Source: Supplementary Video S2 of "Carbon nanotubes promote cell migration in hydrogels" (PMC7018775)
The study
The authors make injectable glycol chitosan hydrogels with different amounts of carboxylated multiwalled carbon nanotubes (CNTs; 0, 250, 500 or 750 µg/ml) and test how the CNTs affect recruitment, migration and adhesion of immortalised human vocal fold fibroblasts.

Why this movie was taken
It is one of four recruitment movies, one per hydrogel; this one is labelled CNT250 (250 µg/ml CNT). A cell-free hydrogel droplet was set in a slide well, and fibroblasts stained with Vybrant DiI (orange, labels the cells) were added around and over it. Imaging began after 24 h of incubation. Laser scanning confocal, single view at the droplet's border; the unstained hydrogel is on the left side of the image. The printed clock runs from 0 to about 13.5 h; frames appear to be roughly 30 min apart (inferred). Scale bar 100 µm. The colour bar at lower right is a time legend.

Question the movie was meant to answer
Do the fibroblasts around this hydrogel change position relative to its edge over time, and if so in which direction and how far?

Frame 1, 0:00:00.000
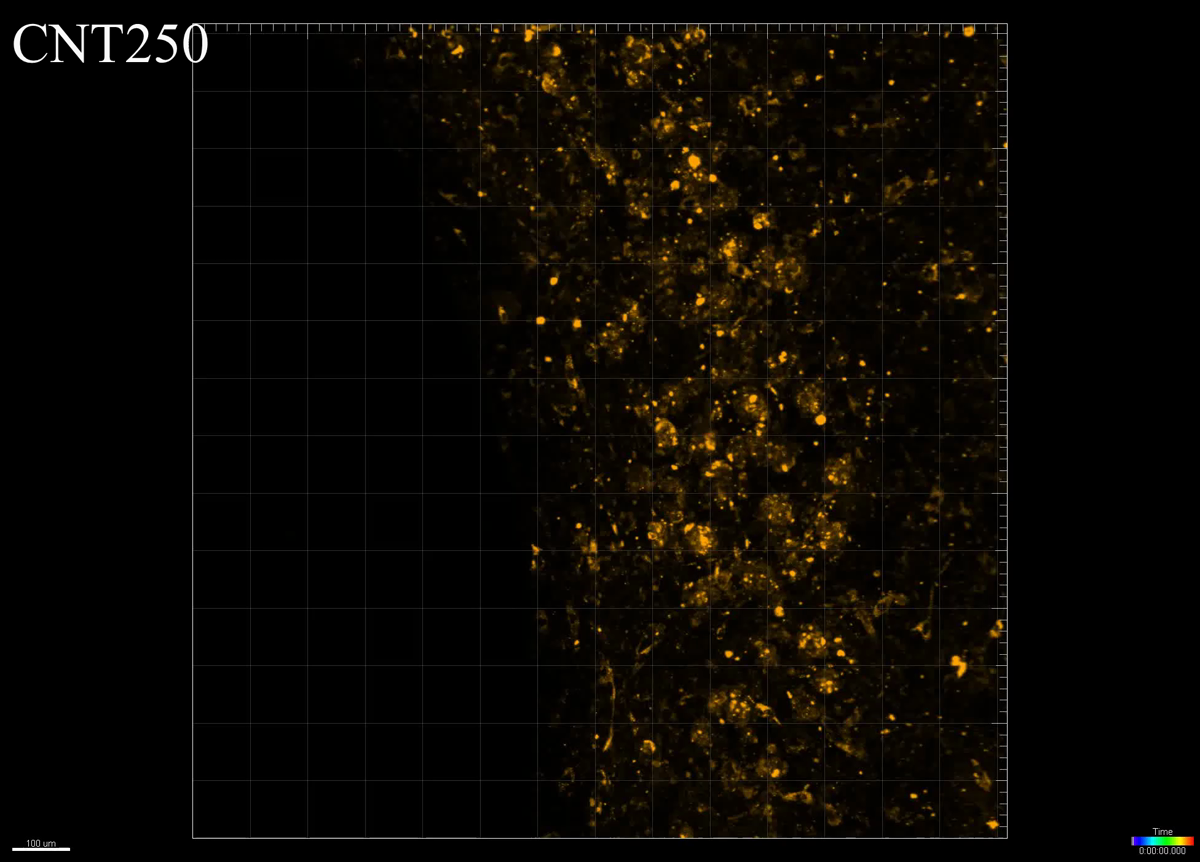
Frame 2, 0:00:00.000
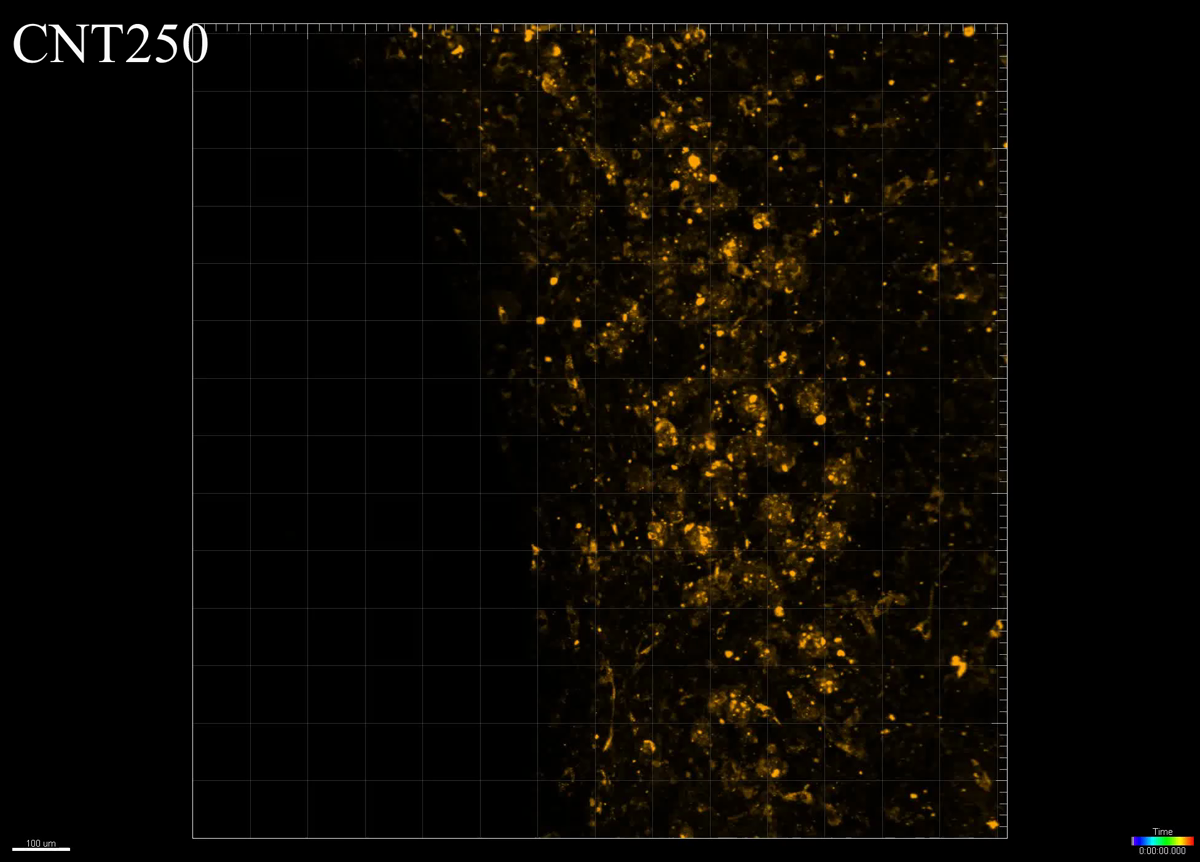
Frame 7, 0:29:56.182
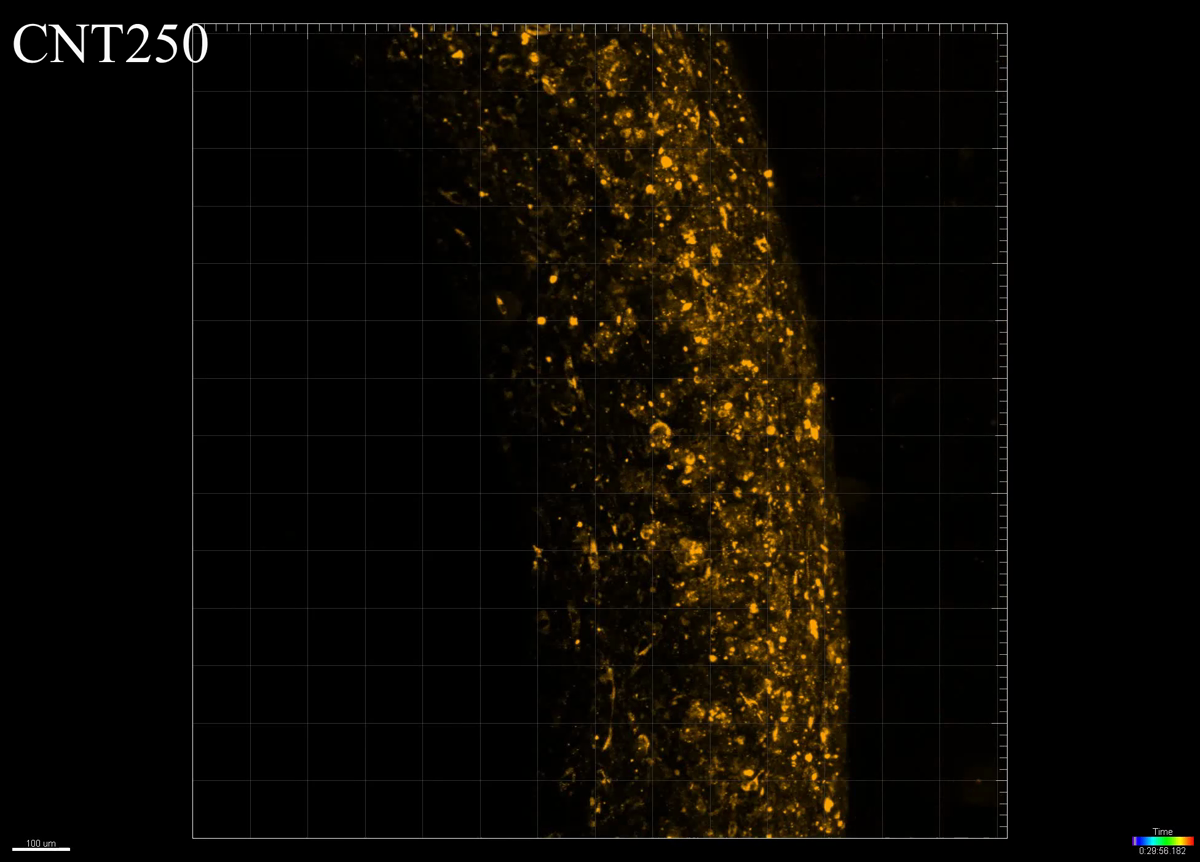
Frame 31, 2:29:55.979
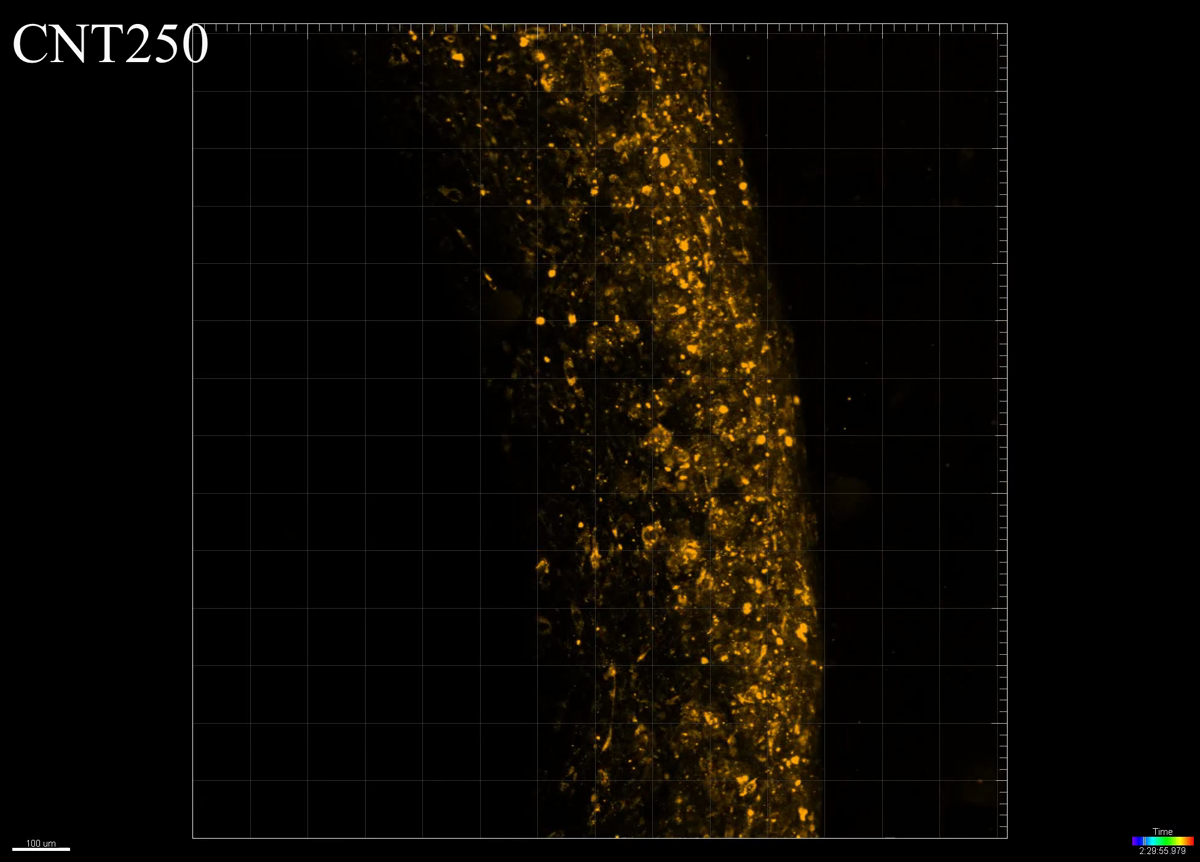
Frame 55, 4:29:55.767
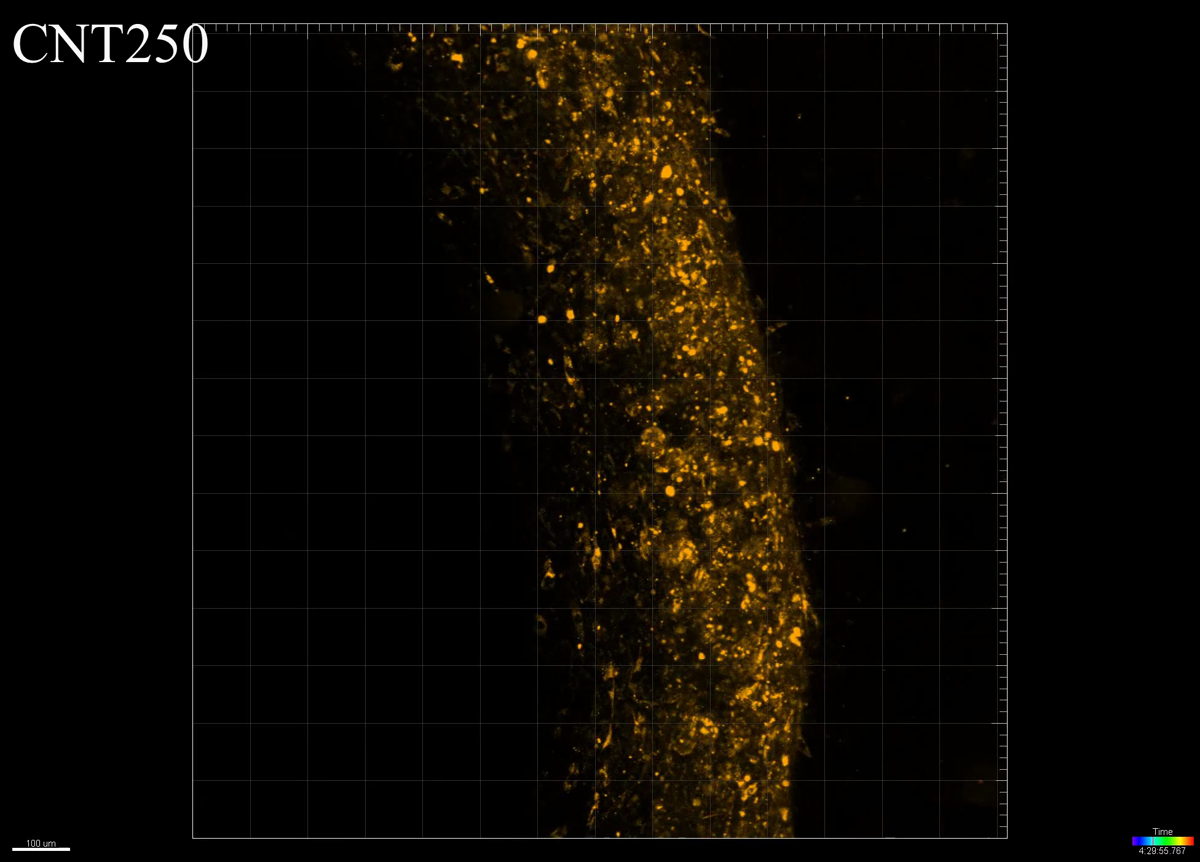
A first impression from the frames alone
Within half an hour the connected fibroblast layer collapses toward a stationary gel-side front. Seen: cells fill the far side at 0 h. By the 0.5 h frame that side is nearly empty and ends in a smooth dense margin. Outermost cells moved more than about 250 µm, deeper bodies about 50-90 µm, front cells hardly at all. Shortening is therefore graded and concentrated at the free side, unlike stage drift. According to the earlier notes, the other three wells, including the one without nanotubes, collapse in the same interval. Known: fibroblasts usually crawl far more slowly, and dense sheets can peel and contract when disturbed. Inference: stored tension was released when far-side adhesion failed, probably by a shared disturbance at the start of imaging. This matters because a recruitment measure starting at 0 h would count passive sheet recoil as migration.

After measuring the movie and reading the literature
Fibroblast layer collapses toward the gel
In the first half hour of filming, the cell layer around all four gels filmed, including the one without nanotubes, collapsed into a dense band against the gel, most likely because a connected sheet came loose from the dish and sprang back, although the coming loose itself was not seen.

What is not tested comes first: these files offer no view of the dish surface, no images between 0 and 0.5 h, no z-stacks and no drugs. That the layer detached, was under tension, or was disturbed at the start is inference.

What is seen is a collapse in 4 of 4 wells, the nanotube-free control included. At clock 0 cells fill the field beyond the gel border; at 0.5 h they form a dense band with a smooth outer margin. The mean distance of signal from the gel-side front fell by 51, 169, 217 and 129 µm (CNT250, Control, CNT500, CNT750). None of the 26 later intervals brought it inward by more than 9 µm in any well.

In CNT250 this is not drift or a changed field. Landmarks move 0, 4 and 13 µm at 0-100, 100-200 and 200-300 µm from the front (121 landmarks; none in the rotated null), and the tracker recovers an artificial graded compression over that range. The gradient is weak in CNT500, rests on 16 matches in CNT750, and cannot be tested in Control. No outermost cell was followed, so the reader's 250 µm is inferred from the emptied strip. The front is not strictly still in Control and CNT750. Total signal rises in two wells, is flat in one and falls 35% in Control, so some cells there may have been lost or left the imaged depth.

The best reading is a connected layer that let go of the uncoated floor and shrank toward the part held at the gel. Two of four wells show a crease and flap, and the Control already has an emptied corner at clock 0. The behaviour is known: dense fibroblast sheets peel in 5-25 minutes after shaking or medium change (PMC13274700), and released human fibroblast sheets nearly stop contracting by about 30 minutes (PMC3724772).

The source displays the change without naming it. Fig. 1b's outlines at 0 and 4.5 h contain it, and the text calls it movement toward the gel. Fig. 1c starts near 0.5 h and shows only 2-4 µm at its next point, so its averages seem not to include the collapse. The concern that recoil inflated the plotted migration is thus not borne out; the concern that outlines and videos show recoil as recruitment is reasonable. Since the control collapses too, nanotubes are not needed for it. The finding is an ordinary sheet behaviour in an assay where it can mislead. The correction to the paper could not be read.

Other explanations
(1) Different depth or position of the 0 h stack, about 5%: against, gel-side cells match one by one at zero shift and shift grows with distance in CNT250. Lifting of the far part out of the imaged depth could add to the emptying; not excluded. (2) Wash-off of far cells without contraction, about 8%: for, Control loses 35% of its signal; against, the band brightens about twofold in all four, landmarks shift inward in CNT250. Partial loss alongside contraction is quite possible. (3) Active crawling, about 4%: against, mean shift of 51-217 µm in one interval, then at most 9 µm in any later one; no minute-scale tracks to exclude it outright. (4) Gel shrinkage dragging cells, about 3%: against, unmoved front in CNT250; less well excluded in Control and CNT750, where near-gel signal changed. (5) Within the peel reading, scanning light as trigger, about 15%: the Control corner empty at the first scan speaks against it, in one well only. (6) Independent spontaneous peeling in each well, synchronised by equal seeding and age, about 25% within the peel reading.

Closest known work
Nearest: PMC13274700 (opened): dense NIH-3T3 sheets peel from their edges after any perturbation, in 5-25 min, leaving few cells and shrinking strongly; shrinkage survives Y27632, cytochalasin D and other actin drugs. Same: fibroblasts, dense layer, speed, edge-first peel. Differs: PDMS, scalpel-cut edges, days-old culture, no gel, not a migration assay. PMC3724772 (opened): human fibroblast sheet shrinks to 4.9% of its area, nearly finished by about 30 min, with wrinkles; differs: temperature-responsive dish. PMC10008632 (opened): smooth-muscle layers tear within 24 h of dense seeding, edge speed about 150 µm/h, elastic recoil, detachment reduced by blebbistatin; differs: cell type, no gel. PMC8046983 (abstract only): stem-cell sheets shrink 2.4-fold on release. Left as new: only that this happened in, and was displayed as recruitment by, a gel-droplet recruitment assay; not found in the searches made.

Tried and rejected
Free matching over +-130 px gave random-looking far-side arrows. Prior-guided propagation seemed to give 240-380 µm shifts in Control and CNT500; its rotated null also produced large values, and patch inspection showed most >80 µm matches in the other movies were false. The first null gave many coherent vectors onto featureless background; requiring cells at the target removed nearly all of them in CNT250, CNT500 and CNT750 but left 11 in Control, so Control tracking is discarded. Six apparent 388 µm matches in Control are likewise not used. The synthetic compression shows tracking is reliable only within about 300 µm of the front in CNT250. One run returned nothing. Thresholded band width understates the CNT250 collapse because the 0 h layer is sparse. The proposed blebbistatin test alone may not decide: sheet shrinkage survived several actin drugs in one system, though blebbistatin slowed detachment in another.

